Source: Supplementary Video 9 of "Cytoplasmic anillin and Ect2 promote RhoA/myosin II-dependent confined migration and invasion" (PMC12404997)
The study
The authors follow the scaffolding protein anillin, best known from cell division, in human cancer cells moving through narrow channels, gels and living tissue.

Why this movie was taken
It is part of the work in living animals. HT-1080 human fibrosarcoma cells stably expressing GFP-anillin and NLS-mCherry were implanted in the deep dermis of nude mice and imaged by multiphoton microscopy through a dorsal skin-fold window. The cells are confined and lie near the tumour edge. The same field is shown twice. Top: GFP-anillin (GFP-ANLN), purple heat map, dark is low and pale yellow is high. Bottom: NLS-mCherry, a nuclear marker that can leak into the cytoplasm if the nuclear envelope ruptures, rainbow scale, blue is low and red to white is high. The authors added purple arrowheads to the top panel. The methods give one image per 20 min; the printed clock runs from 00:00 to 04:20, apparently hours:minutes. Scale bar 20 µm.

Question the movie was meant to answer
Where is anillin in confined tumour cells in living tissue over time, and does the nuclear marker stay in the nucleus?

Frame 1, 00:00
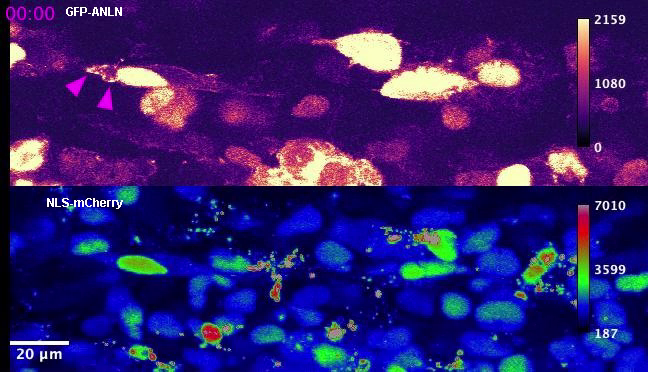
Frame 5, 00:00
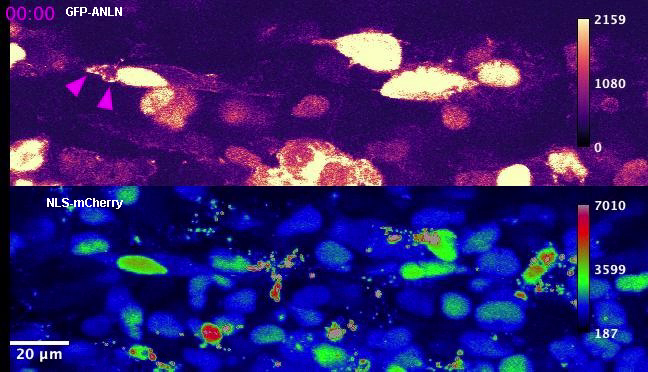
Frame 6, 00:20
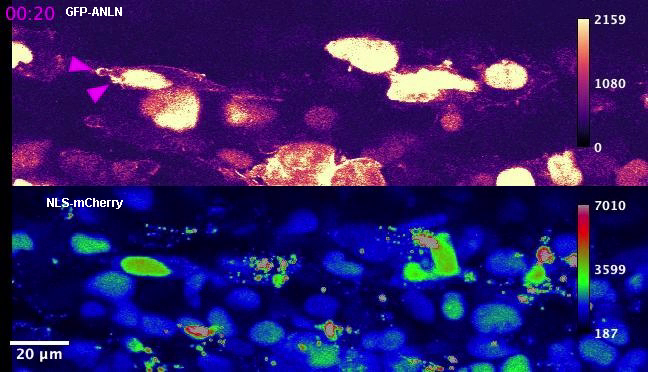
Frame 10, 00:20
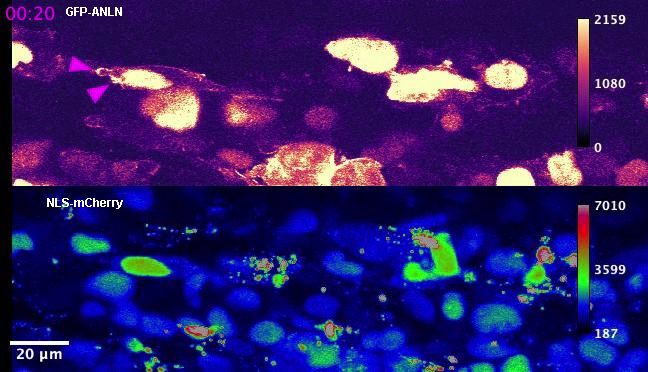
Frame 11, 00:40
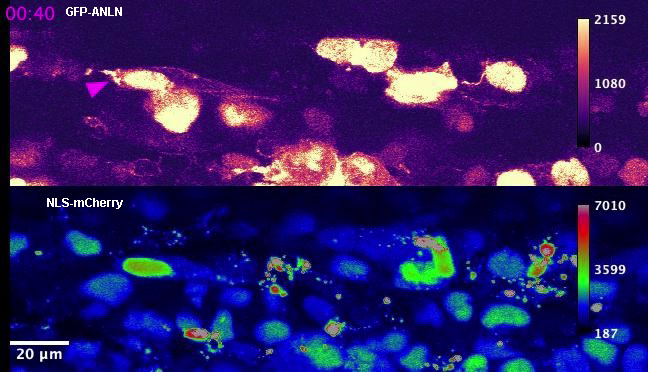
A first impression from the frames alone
Nuclear GFP-anillin falls for hours while NLS-mCherry in the same nucleus holds, so the two nuclear proteins uncouple. Seen: nuclear GFP-anillin saturates at 00:00, is mottled by 01:20 and mid-scale by about 03:00. By 04:00-04:20 the GFP forms a fairly even strip in which the nucleus barely stands out, while NLS-mCherry stays sharp and is at times brighter (02:40-03:00). Known: interphase anillin is mainly nuclear through import, and anillin is degraded via APC/C after mitosis into G1. Inference: the cell may export anillin or reduce its import under confinement, or be a G1 cell degrading it. A simple focus loss should dim both reporters, and rupture should release NLS-mCherry. GFP-specific bleaching remains a serious alternative, although adjacent nuclei brighten in GFP over the same period.

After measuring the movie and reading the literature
Nuclear anillin signal fades while nuclear marker stays
In one tumour cell (1 of 4 followed, each in its own film) in a living mouse, the green signal from the protein anillin in the nucleus falls by at least half in about two hours while a red nuclear marker holds steady, but because the two colours may have sampled different depths, the film cannot show that the nucleus really lost the protein.

What could not be tested comes first: without raw z-stacks, total GFP per cell or a cell-cycle reporter, this movie cannot show loss of protein. It shows loss of projected signal in one cell.

Anillin is stored in the nucleus between divisions and works at the cell cortex. The source paper measures its nuclear exit in channels with or soon after rupture of the nuclear envelope, and also says membrane enrichment can occur without rupture. The finding here is one cell whose nuclear anillin fades while a second nuclear protein stays.

The pixels support it. Over 14 true time points, nuclear GFP is clipped until about 00:40, then falls to 50-56% of scale by 02:40-03:00 and stays there, at least 52% above background. NLS-mCherry goes from 54% to 57% with no cytoplasmic rise, so rupture is very unlikely. Late frames are weaker because a saturated neighbour overlaps. It is seen in 1 of 4 marked cells: in three sister movies the tracked nucleus stays saturated, although clipping hides smaller falls.

The mechanism is open. Export predicts cytoplasmic gain, and the tail and front do not gain. Bleaching predicts loss everywhere, and the tail loses only about 10%. That leaves turnover or depth sampling.

For depth sampling: the colours were scanned separately with 5 µm steps, the nucleus is about 5 µm across its short axis, and the layer in view clearly changes. Three of five tracked GFP regions jump at 01:00-01:20, one of them (R1) losing GFP reversibly while its mCherry holds. One neighbour saturates in GFP more than an hour before its mCherry rises. The brightening neighbours, which the first reader cited against an artefact, are what a moving plane would give.

Against it: only 1 of 2 brightening neighbours shows that lag, R1 later leaves both colours together, and so does a cell in Video 10, by eye. The marked nucleus also keeps falling while N2 and R1 partly reverse at 01:40-02:20. Anillin is a known APC/C target and is low in G1, so turnover would be ordinary biology in a new setting.

Extended Data Fig. 3 appears to plot membrane and NLS ratios for this cell, but not nuclear anillin. I judge the observation real in one cell, the cause undecided with depth sampling barely ahead of turnover, and the interest modest until raw stacks are summed.

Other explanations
1. Real loss by degradation or reduced synthesis (about 35-40%). For: gradual and nuclear, marker intact, no matching cytoplasmic rise; apparent half-time about 1.7 h from 01:00 to 03:00 (inference). Anillin is a known APC/C target and is lower in G1. Against: no division of this cell seen, 0 of 3 sister cells do it, field depth is changing, cell-cycle stage unknown.
2. Export or reduced import under confinement (about 10%). For: the authors propose cytoplasmic redistribution without rupture. Against: GFP in tail (27 to 24.5) and front (40 to 35) does not rise, and the bright front signal falls from 78-95 to 44-77 after 02:40.
3. GFP-specific bleaching (about 5%). Against: tail above background falls about 10% while the nucleus falls >=52%; N1, N2 and the cell at x about 415 stay saturated, though clipping hides moderate bleaching. For: R1 and U also lose GFP, but both lose mCherry too by the end (R1 24 to 8; U 13 to 3 by 04:00), which points to leaving the plane.
4. Nuclear envelope rupture (under 3%): NLS-mCherry neither falls nor leaks; a leak is visible in Video 7.
5. Masking by the overlapping neighbour would raise the reading, and only from 02:40 on.

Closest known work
Nearest: PMC12404997 (opened; source): same protein, cell line and movie; reports steady NLS N/C and fluctuating membrane anillin in this cell. Left as new: the time course of nuclear GFP in this one cell, falling with NLS-mCherry retained.
PMC10802709 (opened by keyword; preprint of the same work): same redistribution claim; no nuclear time course without rupture in the passages read.
PMC7296215 (opened by keyword): states anillin is an APC/C target, citing Zhao and Fang 2005, which I did not read; cell lines, no confinement.
PMC5249142 (opened by keyword): anillin-eGFP in zebrafish retina is lower in G1 and higher in G2; no confinement.
PMC13061550 (opened by keyword): anillin falls in senescent tumour cells and is imported by importin beta 2; no two-colour imaging over hours in the passages read.

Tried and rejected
A mask shift of -6 px suggested by edge scoring was a bias: direct centroids give about 1 px. Its upper-nucleus ROI is kept only as a second reading. The first nuclear ROI seemed to show GFP recovery at 03:20-04:20; this was the saturated neighbour and disappeared when it was excluded. A nucleus/top-rim ratio was erratic and dropped. Step-by-step rank correlation with neighbours was inconclusive because they saturate (0.73, 0.43, 0.02, 0.37); level correlations (-0.78, -0.89, +0.80, +0.95) are strong but any shared trend gives them. My earlier statement that the front signal stays crisp is narrowed: it holds to about 02:20, then weakens and fluctuates. Searches for anillin export without rupture found only the source and its preprint.

